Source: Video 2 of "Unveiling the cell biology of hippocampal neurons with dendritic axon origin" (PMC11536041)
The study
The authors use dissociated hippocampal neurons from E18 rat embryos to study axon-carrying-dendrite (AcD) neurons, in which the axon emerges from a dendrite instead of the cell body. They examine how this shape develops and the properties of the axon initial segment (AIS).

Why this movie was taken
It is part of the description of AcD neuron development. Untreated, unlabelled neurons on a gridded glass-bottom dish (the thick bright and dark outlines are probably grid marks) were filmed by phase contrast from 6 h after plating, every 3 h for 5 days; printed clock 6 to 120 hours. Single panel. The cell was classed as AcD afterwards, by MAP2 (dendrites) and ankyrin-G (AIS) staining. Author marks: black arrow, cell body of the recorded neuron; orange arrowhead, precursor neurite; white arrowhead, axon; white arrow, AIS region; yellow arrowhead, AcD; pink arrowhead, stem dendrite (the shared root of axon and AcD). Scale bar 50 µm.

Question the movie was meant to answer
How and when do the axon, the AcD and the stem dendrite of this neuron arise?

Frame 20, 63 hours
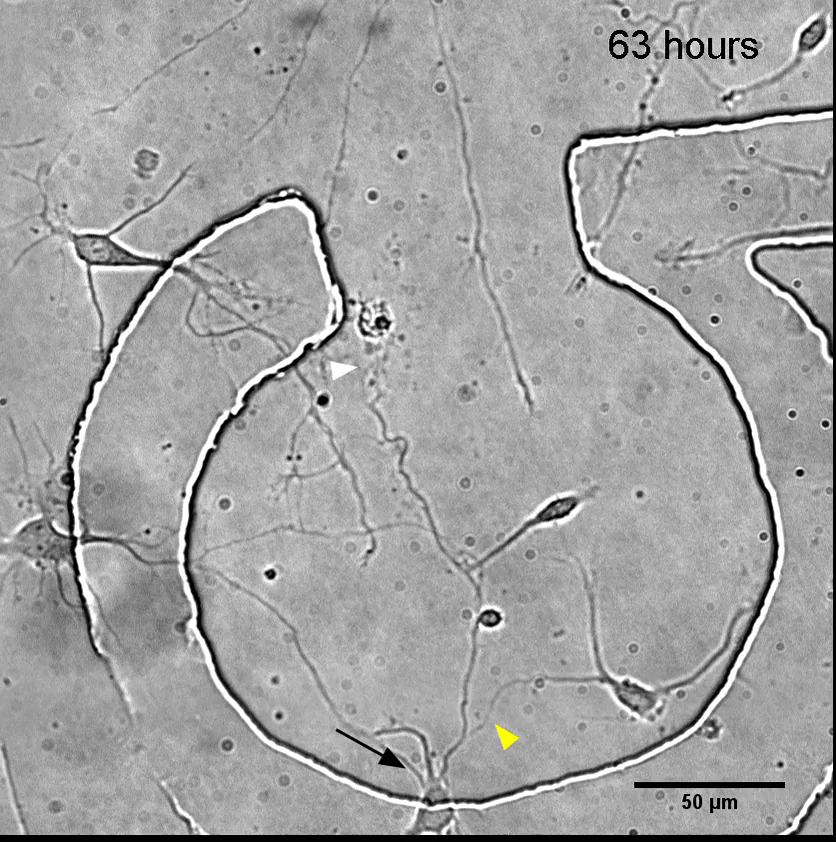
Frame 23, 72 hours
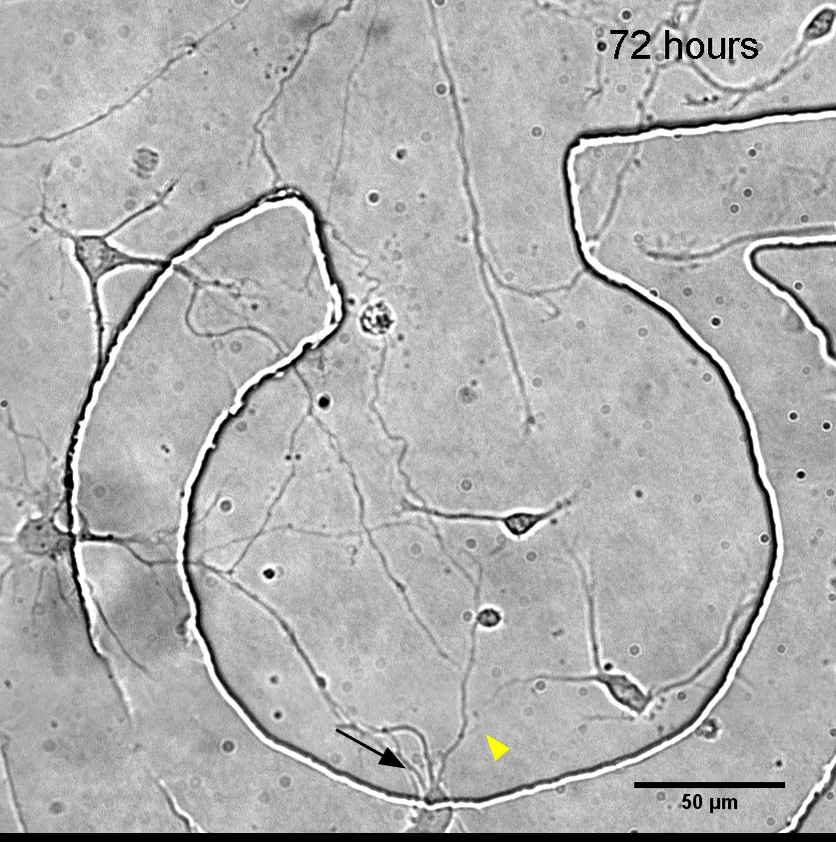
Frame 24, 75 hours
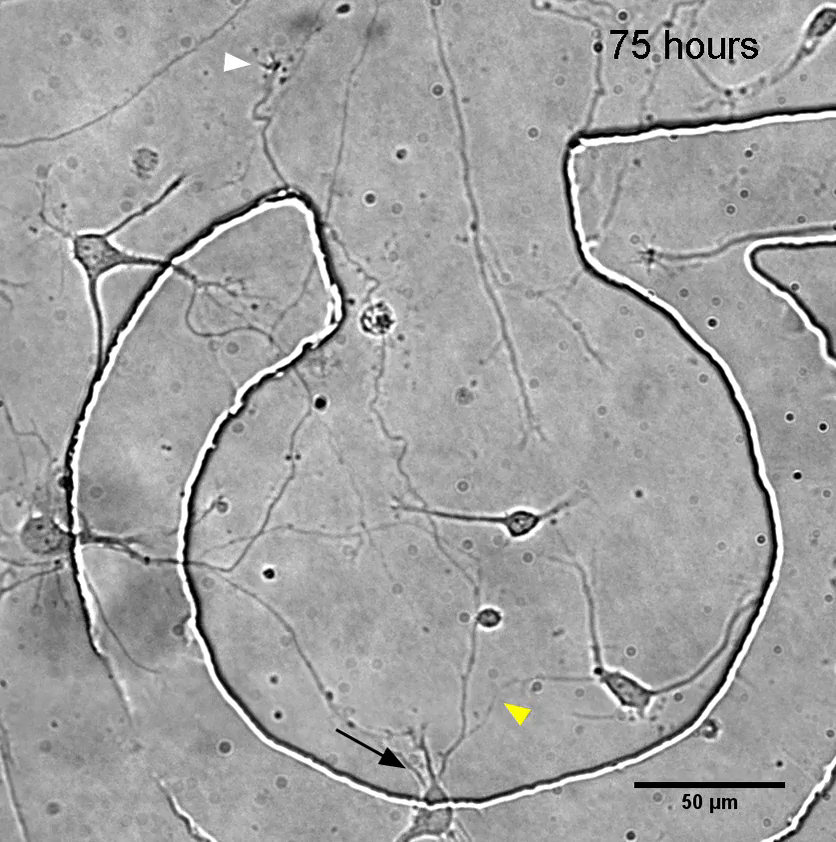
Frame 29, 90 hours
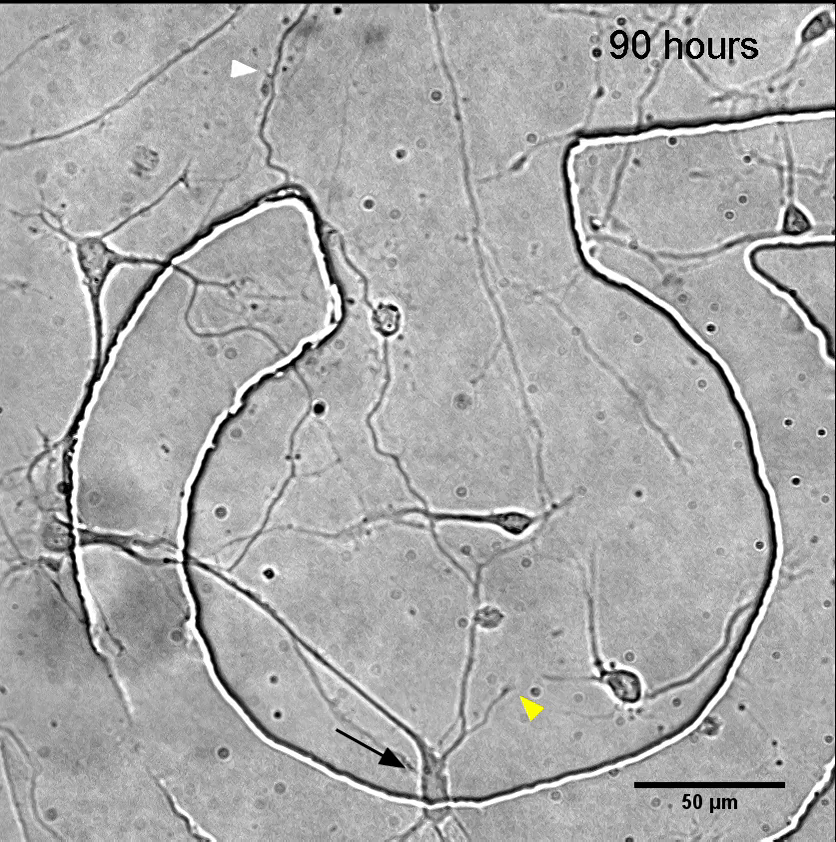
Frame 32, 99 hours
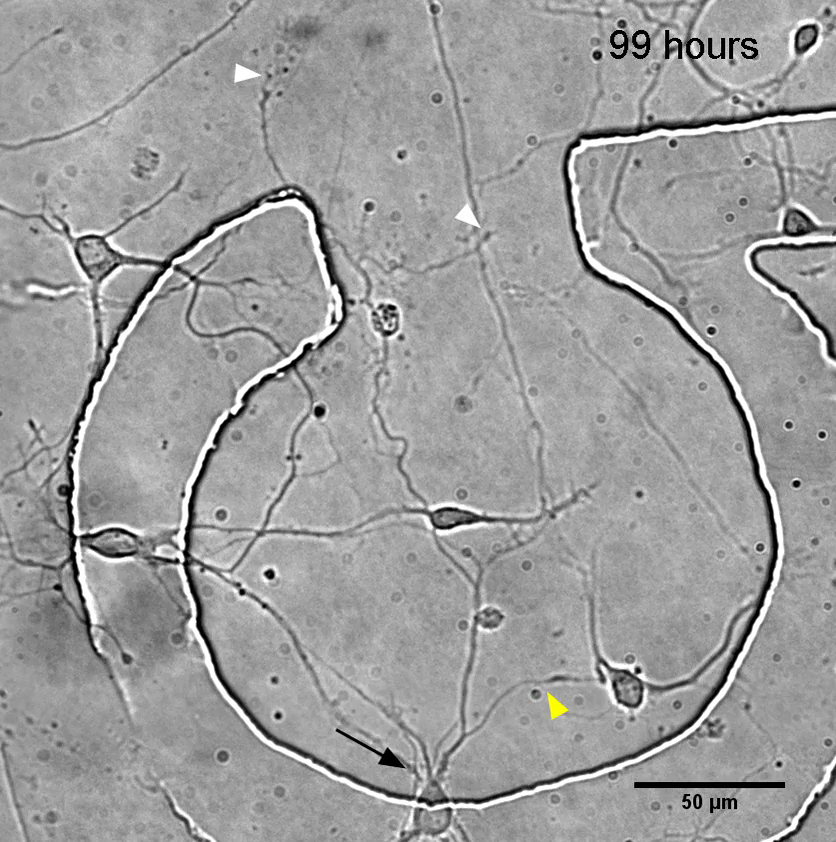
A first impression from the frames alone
AcD retracts after each apparent meeting with the same neighbour's process. Seen: the AcD and the right neighbour's left-facing process form a nearly continuous line at about 63-66, 78, 99 and 111-114 h. Each time the AcD is clearly shorter within roughly 3-6 h (69-72, 84, 102-105 and 117 h). By 84 h the neighbour's process is short too. Both large joint losses of axon and AcD (84 and 117 h) follow such a meeting, which offers an alternative to the notes' cell-wide contractility or dish disturbance. Known: dendrites of some neurons show contact-dependent repulsion through surface recognition molecules. Inference: contact here may trigger local retraction that sometimes spreads to the whole cell. Contacts also fall at maximum length, so chance regression is a serious rival.

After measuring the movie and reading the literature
Young dendrite meets neighbour, then retracts; cause unproven
In one filmed neuron the axon-carrying dendrite was shorter within six hours of each of its four apparent meetings with a neighbour cell, but it also shrank with no visible contact, and its losses tended to coincide with those of a dendrite filmed elsewhere, so contact is not shown to be the cause.

Tests that would separate contact from coincidence (two-colour labelling, minute-scale imaging, removal of the partner) cannot be run on this movie, and those that could be run do not favour contact as the cause.

A collateral that becomes the axon-carrying dendrite (AcD) grows towards a process of the cell on its right. In this one AcD, four meetings are visible as a nearly unbroken line (63-66, 78, 99, 111-114 h), and it is shorter within 6 h of 4 of 4: 11.8 to 5.4, 18.2 to 7.5, 41.7 to 20.4 and about 55 to 15 µm. Whether membranes touched is unresolved; automatic gap detection also bridges visible gaps.

Against contact as the trigger, the AcD falls from 23.0 to 8.4 µm at 90-93 h with an 11 µm gap and no touch in either frame. At 33-36 h it vanishes from an 8 µm separation, though a brief touch is possible there. Longer AcDs lose more. Loss follows 5 of 5 contact frames and 8 of 22 others, but 5 of 5 against 8 of 14 once lengths are at least 10 µm (p=0.11; frames not independent). The AcD also stays along the neighbour from 111 to 114 h.

In Video 3, one AcD touches and releases a neighbour but also stays against it in most sampled frames from 57 to 84 h. The other has no visible partner and still falls 17.8 µm at 90-93 h, though near a grid edge.

A further test weakens both contact and purely intrinsic cycling. Of the main AcD's 7 falls over 3 µm, 5 coincide with falls in the V3B AcD (p=0.011, post hoc). With a 4 µm threshold it is 3 of 6 (p=0.16), and V3A does not follow (rho 0.09). The dish was refilled daily, so a shared disturbance is a live rival, but a shared dish is not documented. At 84 and 117 h the proximal axon darkens too, consistent with a wider event in the cell. A strand from the tip to the neighbour at 117 h suggests adhesion yielding, from one event.

The authors already report rounds of elongation and retraction of this collateral, citing this video, but not contact. The partner process is not visible in their MAP2/ankyrin-G panels. Transient contact then retraction is known for hippocampal dendritic filopodia (PMC3788765). Contact-independent cycling, perhaps with shared disturbances, is the best account; a small contact effect remains open.

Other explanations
1. Shared culture disturbance (refill, temperature, stage) driving falls in several cells, about 20%, and possibly added to intrinsic cycling. For: V2 and V3B both fall after frames 22, 26, 29, 33 and 37, 5 of V2's 7 falls over 3 µm (p=0.011); lag-0 correlation is the highest of nine lags; daily medium refill and 12-hourly water refill. Against: threshold-sensitive (3 of 6 above 4 µm, p=0.16); V3A does not follow (rho 0.09, p=0.43); V3A-V3B rho 0.07; three pairs tested without correction; whether the cells share a dish, and refill times, are not stated. At 84 h the same neuron's leftward processes remain extended.
2. Contact-triggered repulsion, about 10%. For: 4 of 4 meetings then loss; the neighbour's process is also short at 81 h. Against: loss without visible contact, growth along the neighbour to its cell body with no loss at 114 h, long contacts in V3A.
3. Adhesion giving way under pull, about 10%. For: a faint strand joins the AcD tip to a stub at 117 h, and the process by the neighbour is darker then (144) than at 108 h (59) or 120 h (54). Against: 1 event, cells not separable in phase contrast.
4. False contact by overlap, halo or focus: minor. It could make meetings look like contact but cannot make the length changes; debris contrast is somewhat lower at 117-120 h.

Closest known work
PMC11536041 (opened in passages): the same cycles in the same video; contact not considered.
PMC3788765 (opened in passages), nearest outside paper: cultured rat hippocampal dendritic filopodia touch, mostly stay at least 1 h, then detach and retract, some staying 1-24 h; primary dendrites also protrude and retract. Same: transient contact then retraction, same culture type. Differs: filopodia, fluorescent label, 30 min imaging, framed as adhesion. Left as new: only a possible excess of whole-AcD retraction after contact, which is not shown here.
PMC4338060 (opened in passages): cultured mouse hippocampal dendrites extend, retract and are replaced until about DIV10-13; no AcD.
PMC9635824 (opened in passages): microtubule retrograde flow keeps young neurites fluctuating and can drive retraction; untested in AcDs.
PMC5233417 (opened in passages): dendrites in contact with astroglia are smaller; glial, not neuronal, contact.
PMC11440617, PMC4548409 (search openings only): retinal repulsion and self-avoidance.

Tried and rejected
Tests that came out against contact: length-matched loss, partner-free AcD, persistence of contact in V3A. Tests that cannot be run here: two-colour membrane contact, minute-scale order of events, partner removal. Automatic gap as proof of contact: rejected, bridges visible gaps. Author arrowheads as V2 length: not used, they stop short at 99-114 h. Loose contact set adding 63 and 75 h: 6 of 7 versus 7 of 20 within 6 h (p=0.03), 6 of 6 versus 7 of 13 at length 10 µm or more (p=0.06). Strict set across all AcDs of 5 µm or more favours contact (p=0.016) but is confounded by length. My earlier view that V3 showed no matching losses was too quick: V3B falls 8.4 µm from 81 to 84 h, and the synchrony test was then added.

